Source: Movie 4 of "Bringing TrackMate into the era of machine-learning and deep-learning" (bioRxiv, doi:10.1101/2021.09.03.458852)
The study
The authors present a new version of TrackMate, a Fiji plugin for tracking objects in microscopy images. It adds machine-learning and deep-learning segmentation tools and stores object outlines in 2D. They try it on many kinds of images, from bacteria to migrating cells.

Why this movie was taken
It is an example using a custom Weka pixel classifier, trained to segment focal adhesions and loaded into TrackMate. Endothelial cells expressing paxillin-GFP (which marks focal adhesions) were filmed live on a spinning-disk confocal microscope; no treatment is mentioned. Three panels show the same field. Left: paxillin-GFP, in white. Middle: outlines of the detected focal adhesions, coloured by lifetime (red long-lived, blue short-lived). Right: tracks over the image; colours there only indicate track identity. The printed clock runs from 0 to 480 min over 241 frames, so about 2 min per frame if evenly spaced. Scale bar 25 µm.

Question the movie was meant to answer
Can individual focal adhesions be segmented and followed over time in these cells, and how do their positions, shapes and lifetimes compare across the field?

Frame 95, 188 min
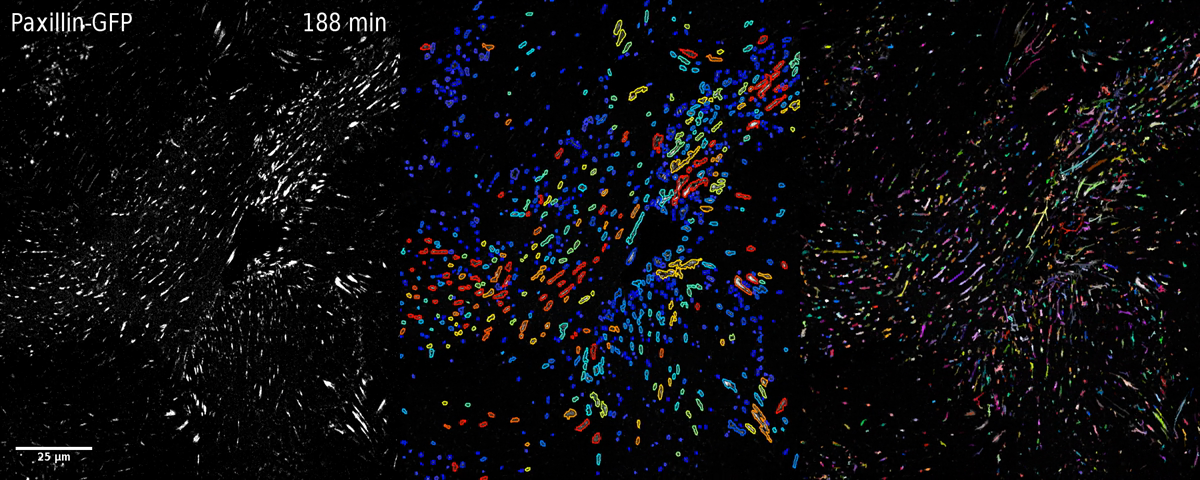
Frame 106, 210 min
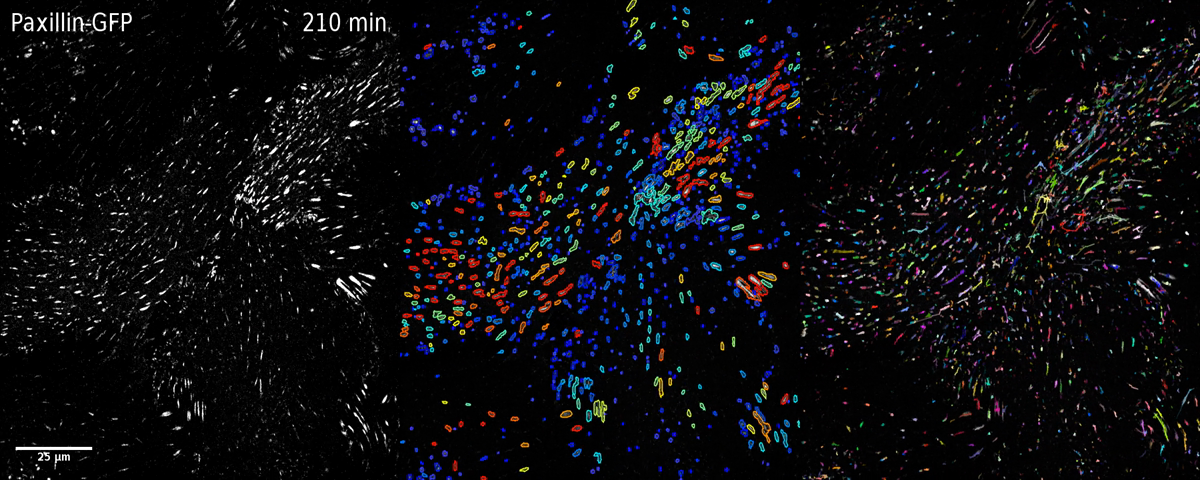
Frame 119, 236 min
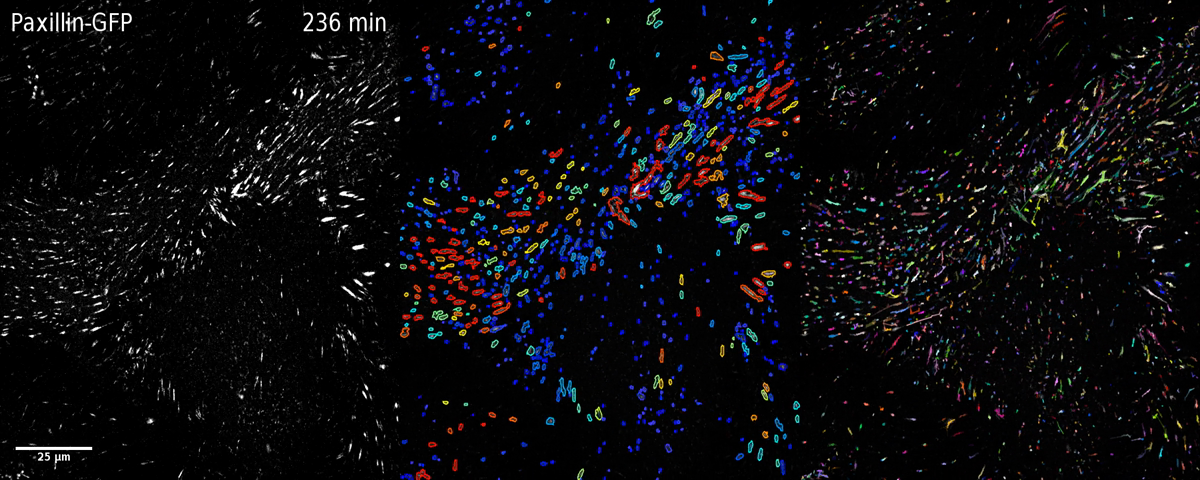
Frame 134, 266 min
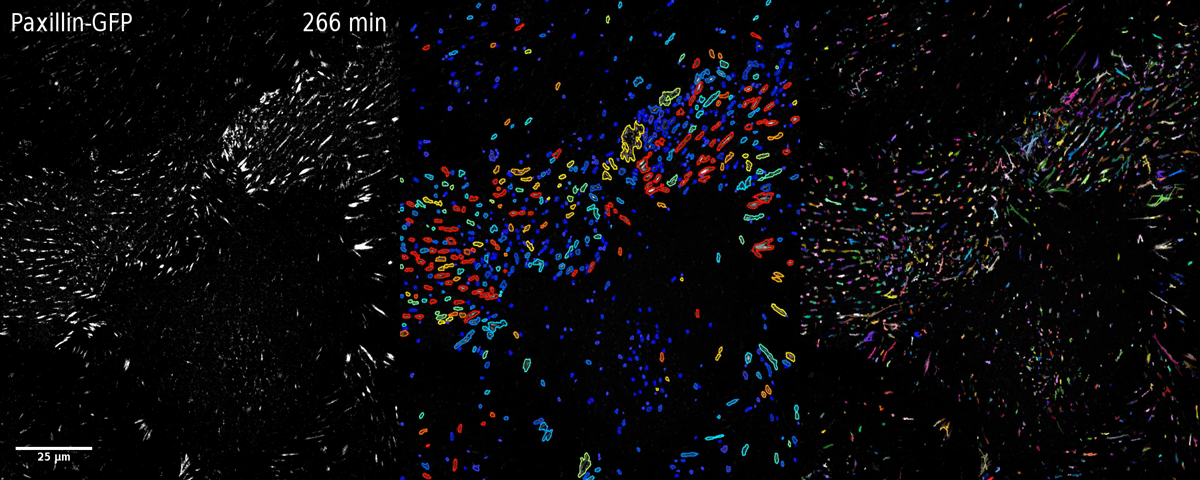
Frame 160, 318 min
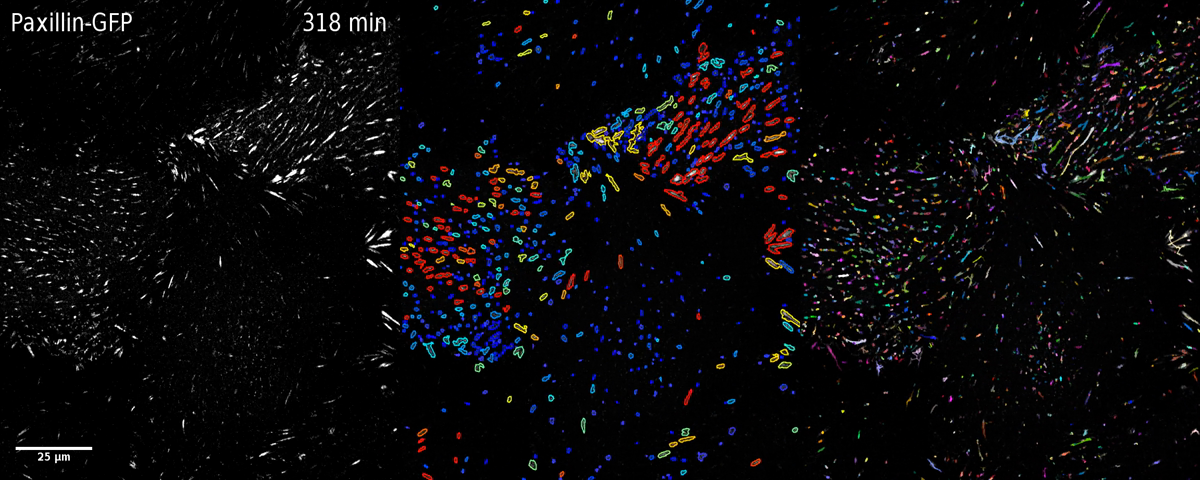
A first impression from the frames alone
A cell gives up most adhesions but stays spread for hours. Seen: from about 200 to 236 min, most contacts beneath the lower neighbour disappear, while diffuse paxillin remains above the level of the earlier cell-free gaps and its area stays filled through at least 318 min. Known: loss of matrix adhesion usually favours rounding or retraction. Inference: this cell may be held by neighbours through cell-cell junctions, by adhesions poor in paxillin, by contacts too small to detect, or it may lie partly over or under another cell. The quick change from pushing fan to sparse state could mark a drop in contractility.

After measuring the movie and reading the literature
A spreading cell loses adhesions but stays flat
One endothelial cell in one movie spread into a closing gap, then lost about two thirds of the area of its anchors to the surface while staying spread for hours, a sparse state already known in crowded endothelial layers; why this cell changed while its bright neighbours did not is untested.

An endothelial cell at the bottom of the field spreads upward into a gap and then becomes sparse in adhesions without rounding up. This is seen in one cell of one movie. Two things should come first. No test of cause can be run, because nothing marks junctions, actin, membrane or the cell cycle. And the one comparison the movie allows goes against a simple contact explanation: of five cell-at-gap-closure events, only this one was followed by emptying.

The observation itself holds. Within a moving outline, adhesion area falls from 9.3% of the footprint at 176 min to 4.4% at 228 and 2.0% at 318, whether the outline is shrunk or enlarged by 1.7 µm. Bright neighbours stay dense to 318 min, every threshold shows the fall, and surviving spots are sharp. Bleaching, defocus and missed contacts do not account for it.

The timing needs correcting. Density starts to fall near 170 min, before the gap closes at 192-200 min. Until about 212 min total adhesion area is steady while the footprint grows from 3,100 to about 5,100 µm², so the early fall is partly dilution. The cell-wide loss comes later: total area drops from 282 to 100 µm² between 212 and 292 min, including the rim.

Turnover is mixed. My fixed-patch analysis suggested that new adhesions almost stopped, but the cell moves through that patch. Measured in the moving outline, interior births per area are flat and each adhesion's risk of dying rises from about 0.047 to 0.073 per min. At the front, after closure, births fall fourfold and risk doubles. At the rim births fall and risk does not change. Dying adhesions move little.

The reader's surprise that the cell stays spread is weakened by known biology: confluent endothelial cells carry few paxillin adhesions and scratch-edge cells many, and VE-cadherin knockdown raises the number (PMC2845098). The front-patch change resembles adhesion loss at contacts in neural crest (PMC5988567). That junctions hold this cell is plausible but untested; a G2 state (no division followed), partial overlap, or paxillin-poor adhesions are not excluded. The haze cannot settle whose cell it is, given rolling-ball subtraction and dim neighbours.

Supplementary Fig. S5 shows the sparse cell at 240 and 360 min without comment; Figs 1 and 2 hold no adhesion data. What remains new is a live sequence in one cell between states already known from fixed cells. Interest is low to moderate.

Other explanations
1. Ordinary front-to-back turnover plus dilution by spreading (about 20%): fits 176-212 min, when density falls but total adhesion area does not. Against: total area and rim fall by about two thirds afterwards with no further spreading.
2. Cell-intrinsic change, including G2 adhesion loss (about 25%): fits neighbours staying unchanged and the central-first, rim-late order; PMC6122981 reports loss through G2 with a peripheral pattern. Against: no rounding or division in the ~4 h left, though print says several hours can pass. No nuclear or cycle marker. A drop in contractility belongs here; unmeasured.
3. Cell over or under a neighbour, or haze from a neighbour (about 10%): no second edge seen and a continuous footprint, but outlines after ~236 min are uncertain and there is no membrane label.
4. Imaging or segmentation artefact (about 5%): against, neighbours dense at the same times, all thresholds agree, spots sharp. But a 10-px rolling ball and bleach correction were applied, so haze is not quantitative.
5. Paxillin-poor αVβ5 adhesions remain (PMC10920918): compatible with any of these, untestable.

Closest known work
PMC2845098 (opened), nearest: HUVEC; confluent and monolayer-interior cells have few paxillin adhesions, scratch-edge cells many. Same end states. Differs: fixed populations. Left as new: one live cell seen moving between such states, with timing of centre, front and rim.
PMC5988567 (opened): neural crest; adhesions near a new contact disassemble faster through N-cadherin/Src/FAK. Same: shorter adhesion life at the contact, as in our front patch. Differs: local, within minutes, cells then separate.
PMC6122981 (opened): HeLa; gradual G2 loss with peripheral pattern before rounding. Differs: mitosis, not seen here.
PMC10920918 (opened): paxillin lost while αVβ5 scaffold stays; single adhesions.
PMC7996118 (opened): Arg-depleted HUVECs spread more with rim adhesions; different cause.
PMC10225744 (search only): reticular adhesions.

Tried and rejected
My own earlier claim that loss is mainly failed replacement with no faster disassembly: rejected. It came from a fixed patch the cell moved through; with moving outlines interior births per area are flat and death risk rises about 1.5-fold, while front and rim births do fall. Contact as sufficient trigger: rejected, 1 of 5 events. Classifier misses: rejected at four thresholds. Global bleaching or defocus: rejected to 318 min by neighbours and spot width; values after ~360 min not used because all regions dim. Sliding to the rim: not supported, median 0.6 µm net movement over the last 14 min of 58 dying tracks, though a 4-px link limit favours slow objects. Late fall in the left cell (9.4 to 2.9%, 318-478 min) as a repeat: rejected, drift and general dimming. Haze as proof of identity: too weak.

